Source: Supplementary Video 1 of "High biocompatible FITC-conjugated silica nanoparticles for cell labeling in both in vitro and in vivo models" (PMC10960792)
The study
The authors make silica nanoparticles carrying the green dye FITC, with carboxyl groups on the surface (FITC-SiO2-COOH, about 107 nm across), and test them as labels in cultured cells, in spheroids and in live medaka fish larvae.

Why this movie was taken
It belongs to the in vivo tests. It shows a live wild-type medaka (Oryzias latipes) larva at 7 days post-fertilization, newly hatched and about 5 mm long. Larvae in this test were placed for 4 h in E3 medium with 200 µg/ml nanoparticles, then returned to plain E3 and imaged right after exposure and daily afterwards. At this age they feed mainly from the yolk sac and are not given food. Single panel, fluorescence view; green is the FITC channel. No control larva is shown alongside. The time after exposure, frame interval and scale are not stated, and no clock or scale bar is visible in the two frames seen.

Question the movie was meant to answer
Where is green signal seen in the larva, and what movement, if any, is there in the gut during the recording?

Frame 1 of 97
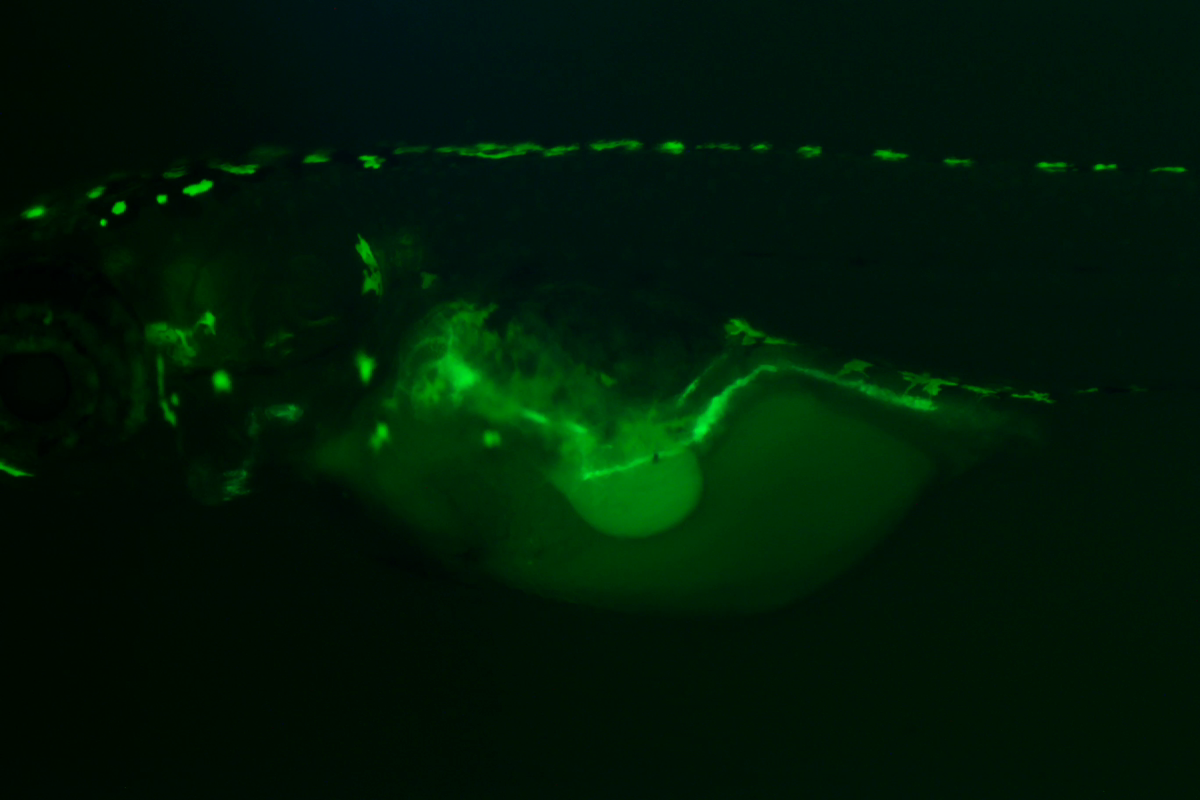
This larva is living off its yolk while its gut becomes a working tube. The gut runs from behind the head, over the yolk sac, to the anus, with an absorptive epithelium wrapped in smooth muscle. In fish larvae generally, enteric neurons and pacemaker cells coordinate that muscle into waves that mix and propel the contents, even before feeding. Medaka have no stomach, so nanoparticles swallowed with the medium should pass directly into the intestine, where FITC would act as a tracer of the lumen.

Here the strongest continuous abdominal signal follows the gut's course: a thin line above the oil droplet, a thicker stretch climbing over the yolk, then a strand toward the vent. That fits particles collected in a narrow lumen, thicker where more content sits or the tube is wider, although the label could also coat the epithelium. The broader anterior glow probably comes from the folded foregut and perhaps neighbouring liver.

Not all the green need be nanoparticles. The separate patches along the dorsal midline, head and upper abdominal wall look like pigment cells, probably autofluorescent leucophores, and the yolk and rounder oil droplet may also glow on their own; no control larva is shown to settle this. Whether the gut is contracting cannot be judged from one frame.

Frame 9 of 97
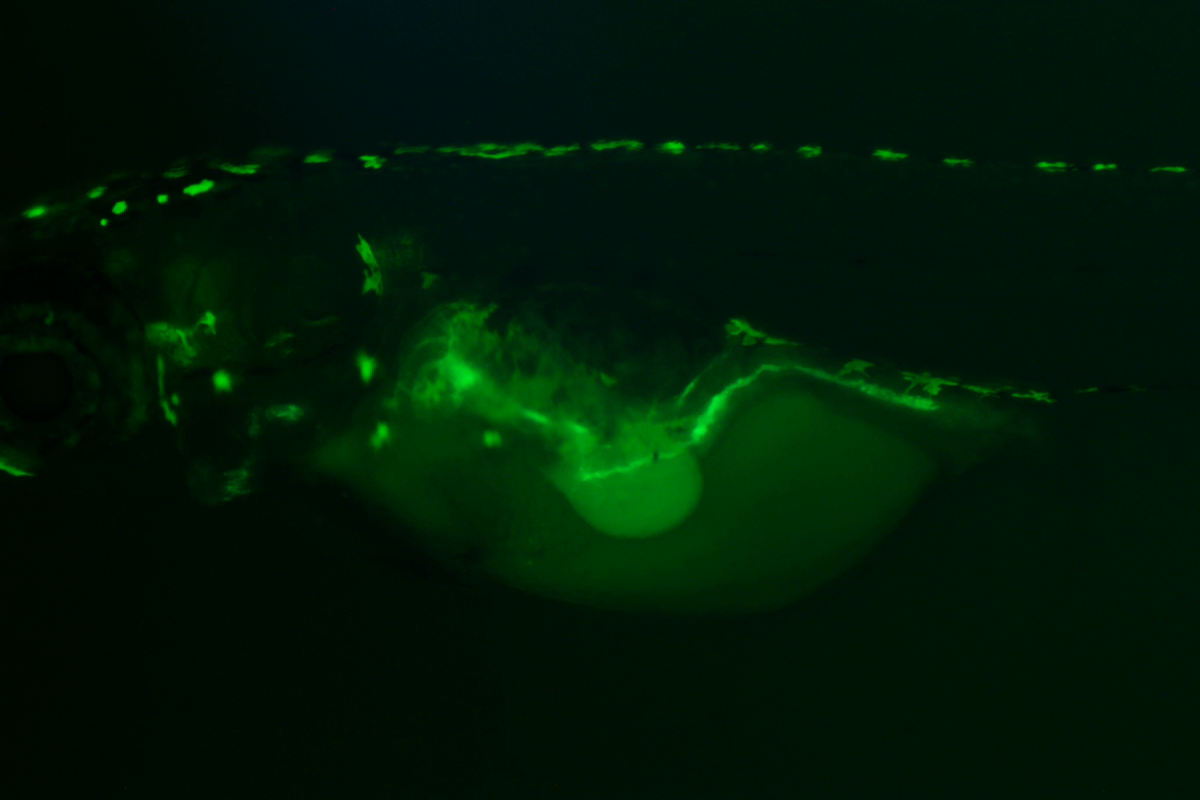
The gut wall gently rocks its contents to and fro here. By frame 5 the upper part of the labelled block on the climb over the yolk gathers into a bright bead about half a tube width nearer the bend, and by frame 8 that bead has slipped back and dimmed. The pigment cells above the bend stay put throughout those frames, so this motion belongs to the gut. Circular muscle squeezing the tube below and relaxing above, then reversing, would shift suspended particles this way, which favours mobile contents over a fixed coat. Slight tilt of a labelled epithelium could mimic part of it.

At frame 9 itself the whole larva makes a very small, quick movement: pigment cells, foregut and gut all soften together and slip slightly toward the vent. The smoother look of the block is therefore motion blur and does not show a narrower lumen.

The bend has ended slightly nearer the vent than at the start, but the strand toward the vent and the anterior glow look much the same. This shows local motility without evidence yet of a travelling wave or net transport.

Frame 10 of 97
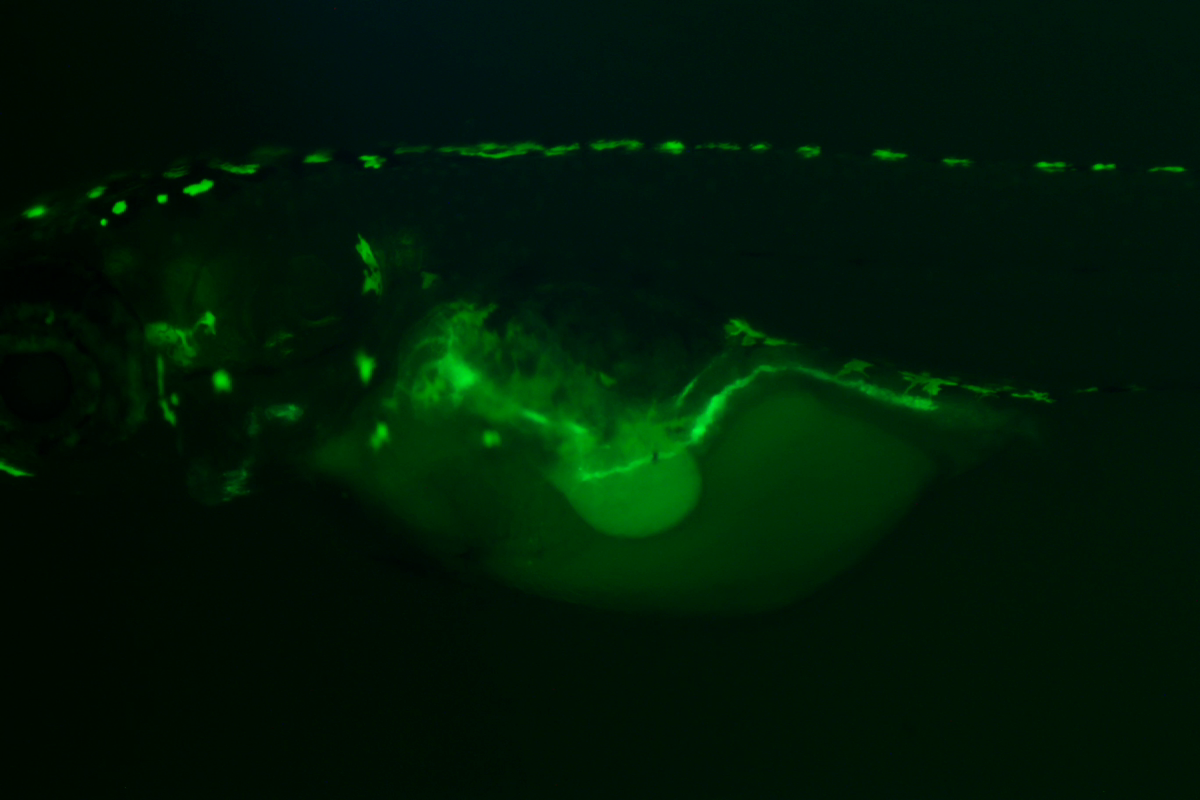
The larva recovers from its slight jolt, and the gut's bend makes a small headward movement of its own. The pigment cells slip back toward the head by a fraction of what the bend moves: the bend, at the top of the yolk, shifts headward by about a third of a tube width. Whole-body recovery therefore cannot account for all of it.

The labelled block where the tube climbs over the yolk looks more uneven along its edges, but the pigment cells sharpen too, so this is regained focus and not ripples of circular muscle. Slight shortening of the tube on the head side could draw the bend that way, as could a small shift of the underlying yolk.

The bright foci keep nearly the same places along the tube, so particles have not visibly been pushed toward head or vent. The foregut glow, the line over the oil droplet and the strand toward the vent are unchanged. One small step cannot show whether a contraction is travelling, or in which direction.

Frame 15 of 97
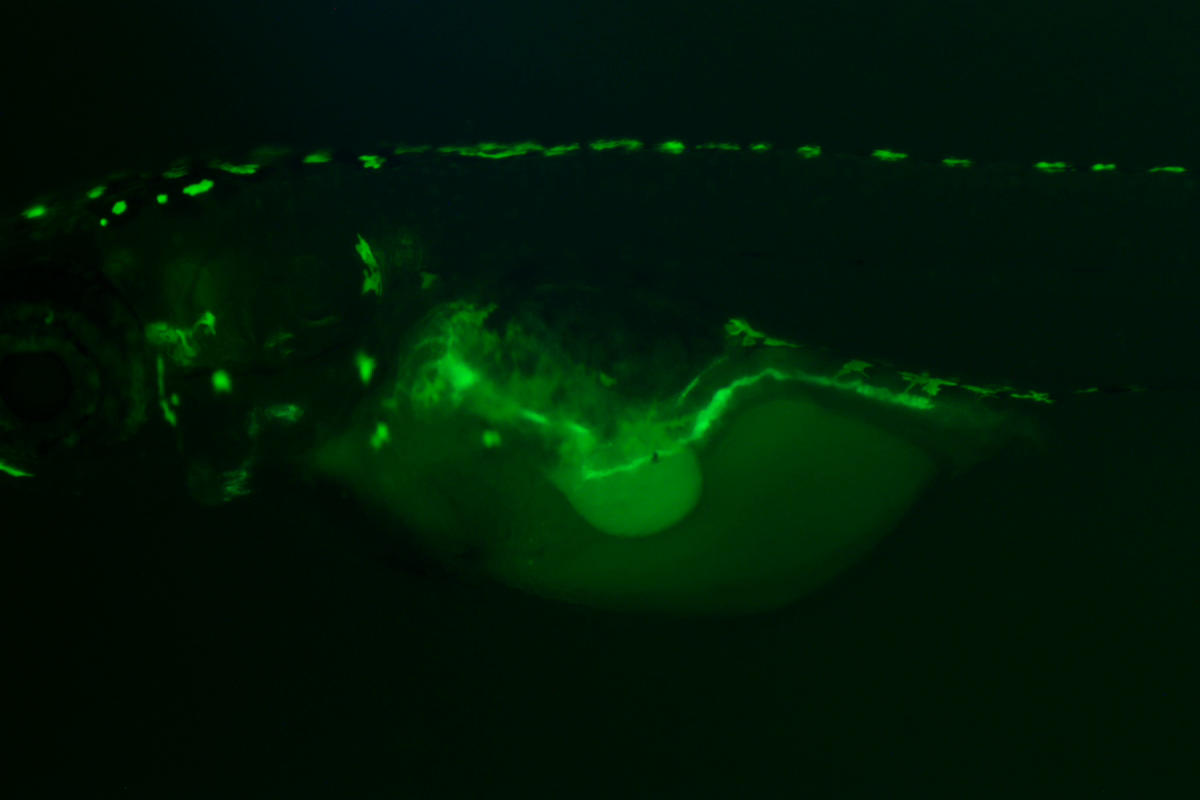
The gut tube is buckling at the top of its climb over the yolk, which strengthens the case for active wall muscle. The smooth arch sharpens into a kink that moves toward the vent and dips just beyond it, while the strand on the vent side is drawn the opposite way, toward the head, by about a quarter of a tube width more than its neighbouring pigment cells. The two sides converge, so the tube between them is shortening or folding. The pigment cells above and the spot on the oil droplet stay nearly put.

Longitudinal muscle contracting just past the bend would pull both sides together. The yolk surface beneath sinks with the kink, so yolk or body wall could contribute, but simple passive carriage would move both sides the same way.

Lower on the climb, the labelled contents form a broader, more even block with a narrower neck above it, as tightening circular muscle at the neck would produce. The slight headward shift of the bend noted earlier has reversed, which suggests back-and-forth motion. The block's bright foci lie a little farther up the climb, but the whole tube has shifted there and the strand gains no obvious content, so net transport is still unproven.

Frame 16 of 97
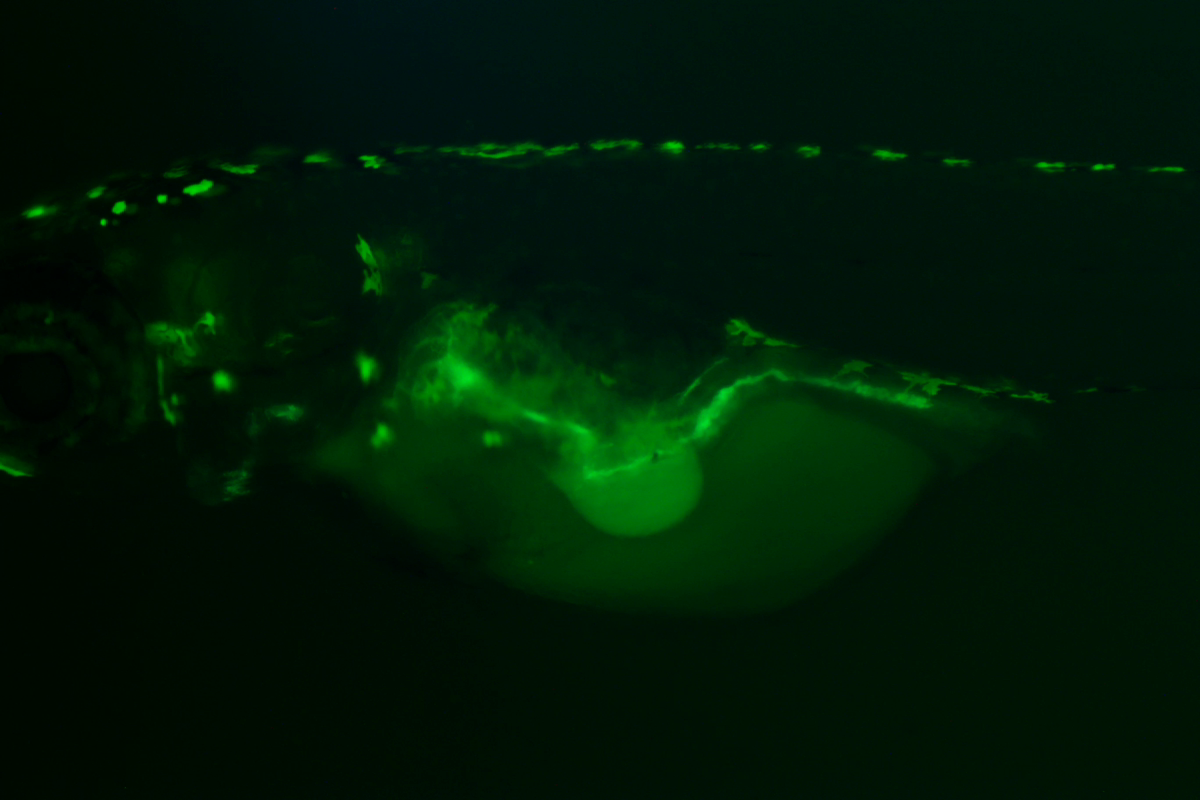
The gut's bend keeps moving toward the vent and the yolk surface under it sinks slightly further, while the pigment cells above and the spot on the oil droplet hold their places within a small fraction of a tube width. This continues the folding of the last interval.

The labelled block on the climb looks wider, softer and less bright at its core, but this is not safe evidence of relaxing circular muscle. The pigment cells of the head and dorsal midline, the foregut glow and the strand toward the vent soften at the same moment, so the whole larva has probably begun a quick movement during this exposure. Blur would also make the two short bright segments between the foregut glow and the oil droplet look longer and more nearly joined.

The bright foci on the climb shift only slightly with the tube, so there is still no evidence of net transport.

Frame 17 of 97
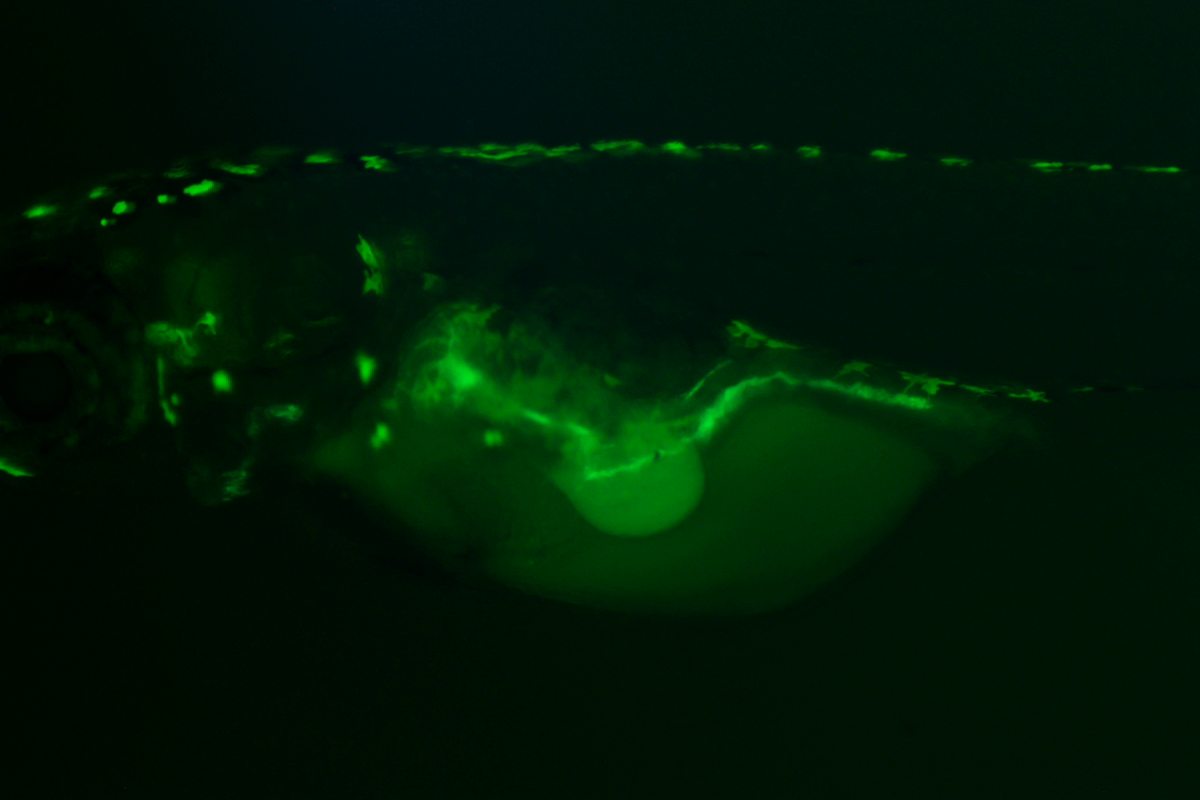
The larva probably twitches its trunk here, and the gut's bend moves further than the twitch can explain. Midline pigment cells over the abdomen shift toward the vent while those farther along the tail shift toward the head, so the trunk between them is bending or foreshortening. Trunk muscle would do this; a nudge to the dish or drift would move all of them the same way. The head moves least.

The pigment cells just above the bend are carried ventward and slightly ventrally, but the bend itself and the thin strand beside the climb travel two to three times as far. That excess belongs to the gut and the tissue tied to it, or to yolk shifting beneath them.

The kink is a little sharper, and the signal just beyond it thins before the strand toward the vent resumes. Local tightening of the wall could produce this, as could the tube tilting out of focus. Pigment cells are smeared, so fine changes in the block's width cannot be read. Its bright foci move with the tube, so net transport remains unproven.

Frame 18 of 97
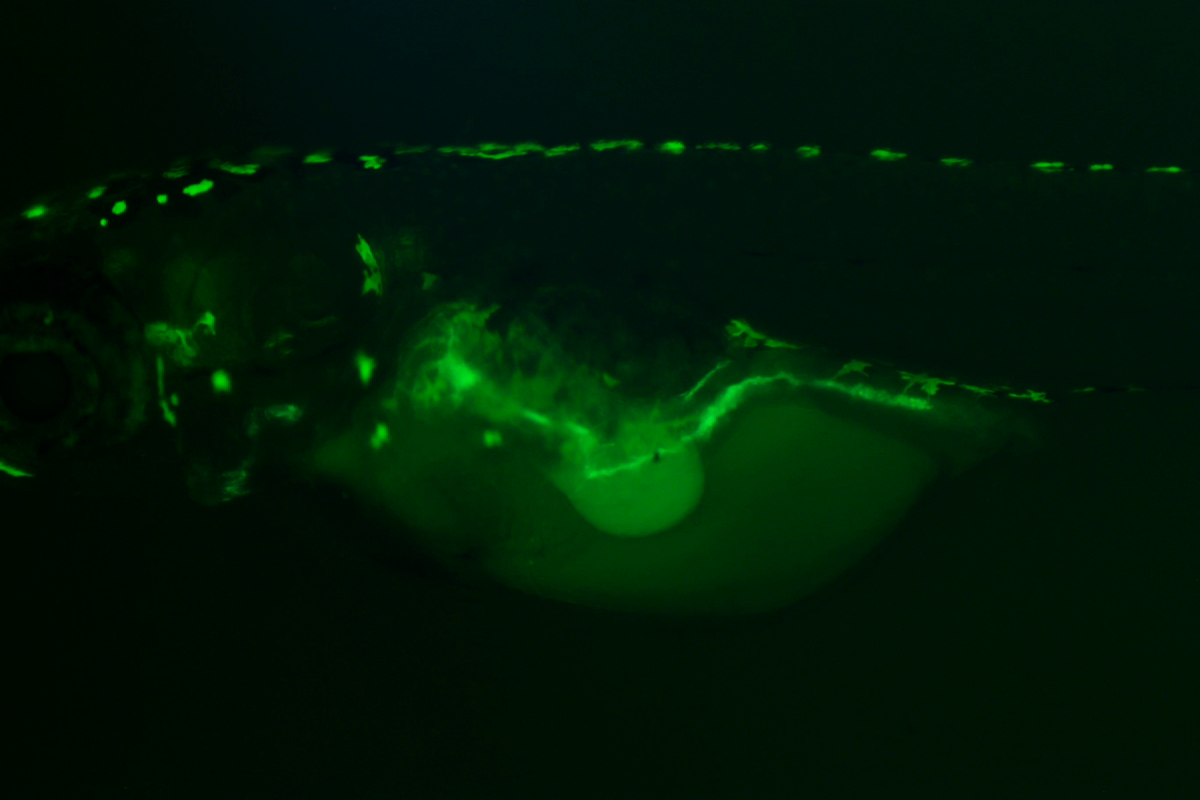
The larva relaxes part of its twitch, while the gut's bend carries on the other way. Pigment cells of the head, dorsal midline and above the bend become crisp again and slip back slightly toward the head. The bend nevertheless moves a little farther toward the vent, and its kink rounds slightly. Moving against the body's recoil makes this local motion of gut or yolk.

The labelled block on the climb looks more ragged and less diffuse, but regained focus explains that, so it is not evidence of a fresh squeeze. Its foci rise slightly toward the bend with the tube as a whole, as longitudinal shortening beyond the bend could produce.

Just past the bend the weak stretch opens further, and the strand on its vent side is more brightly beaded than before the twitch. A narrowed lumen with contents gathered ahead of it would look like this, but so would a fold in the wall, and the strand nearest the vent gains nothing. Transport is not shown.

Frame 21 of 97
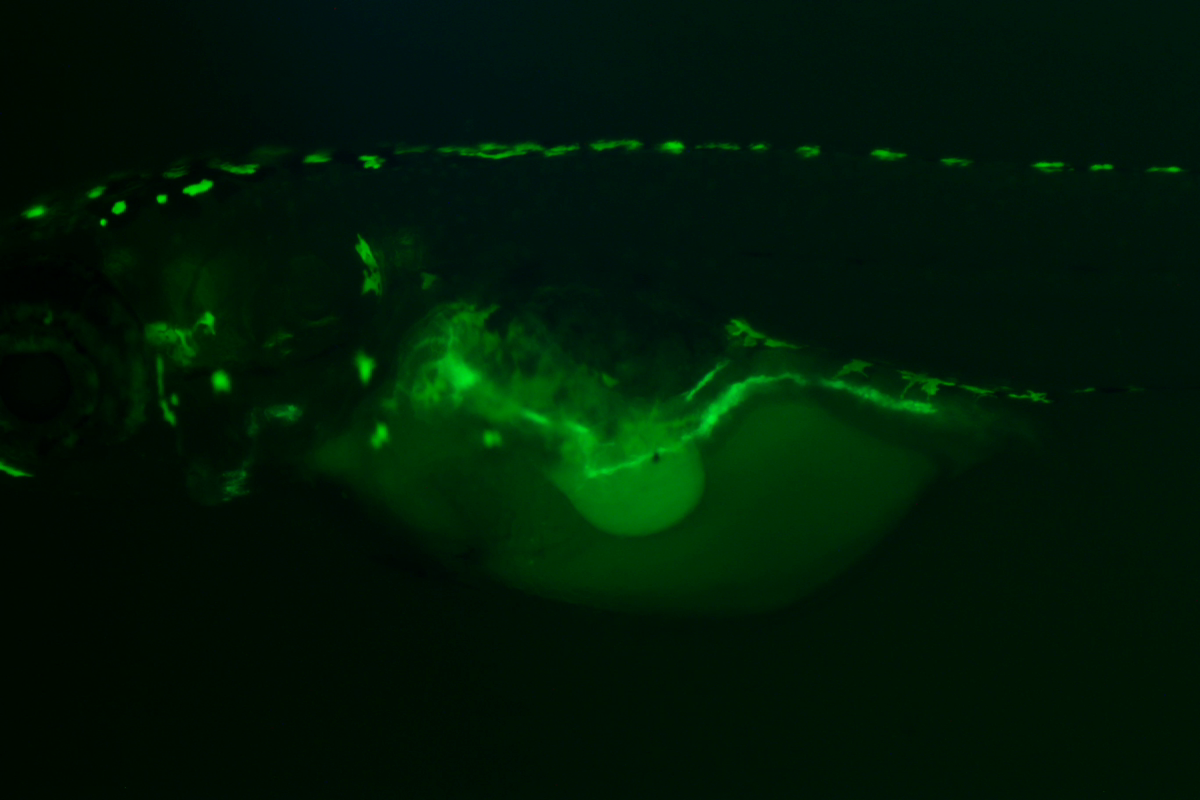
A dip in the gut tube is travelling toward the vent, the first sign here of a propagating wall movement. The tube just beyond the bend, which had sunk, begins to rise, while the strand farther along sinks by about a third of its width, its far end last and least. The strand therefore does not slide as one piece. The bend also edges ventward. The dorsal midline cells, the pigment cells above the bend and the spot on the oil droplet drift only slightly, and toward the head, so whole-body movement cannot account for this.

A contraction passing along longitudinal or circular muscle would move the wall in this order. A fold running down a slack tube pushed by yolk would look similar.

The lower climb is nearly anchored: its brightest focus hardly moves, while the labelled block broadens a little and reaches toward the bend. The weak stretch between bend and strand lengthens and darkens without filling, so the strand's advance reflects wall displacement better than contents flowing into it. Transport is still not shown.

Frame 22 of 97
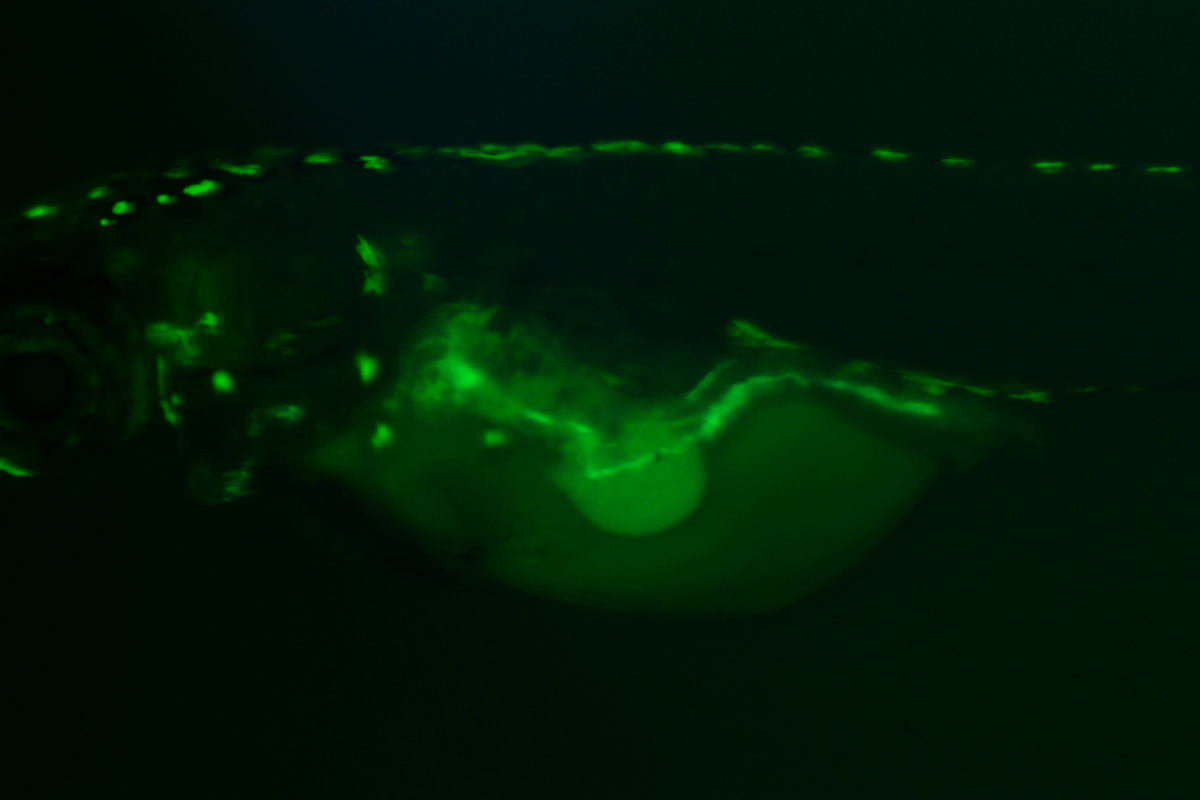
The larva as a whole probably makes a small, quick movement here, and the gut does nothing that can be separated from it. Pigment cells from the head along the dorsal midline, the cells above the gut's bend and the thin strand beside the climb all smear along the body axis, mostly toward the vent. The dark spot on the oil droplet nearly washes out. Because structures outside the abdomen share the smear, gut muscle cannot be its source. A brief trunk-muscle twitch is possible, as is drift of the larva or a nudge to the dish.

The labelled block on the climb looks smoother and wider, but motion blur would do that, so I do not read it as relaxation. The bend moves no farther than the pigment cells above it, and the strand toward the vent is carried ventward along with the pigment cells beside it, so the bend's ventward slide has not clearly continued. The brightest focus remains low on the climb, and no contents have visibly been transported.

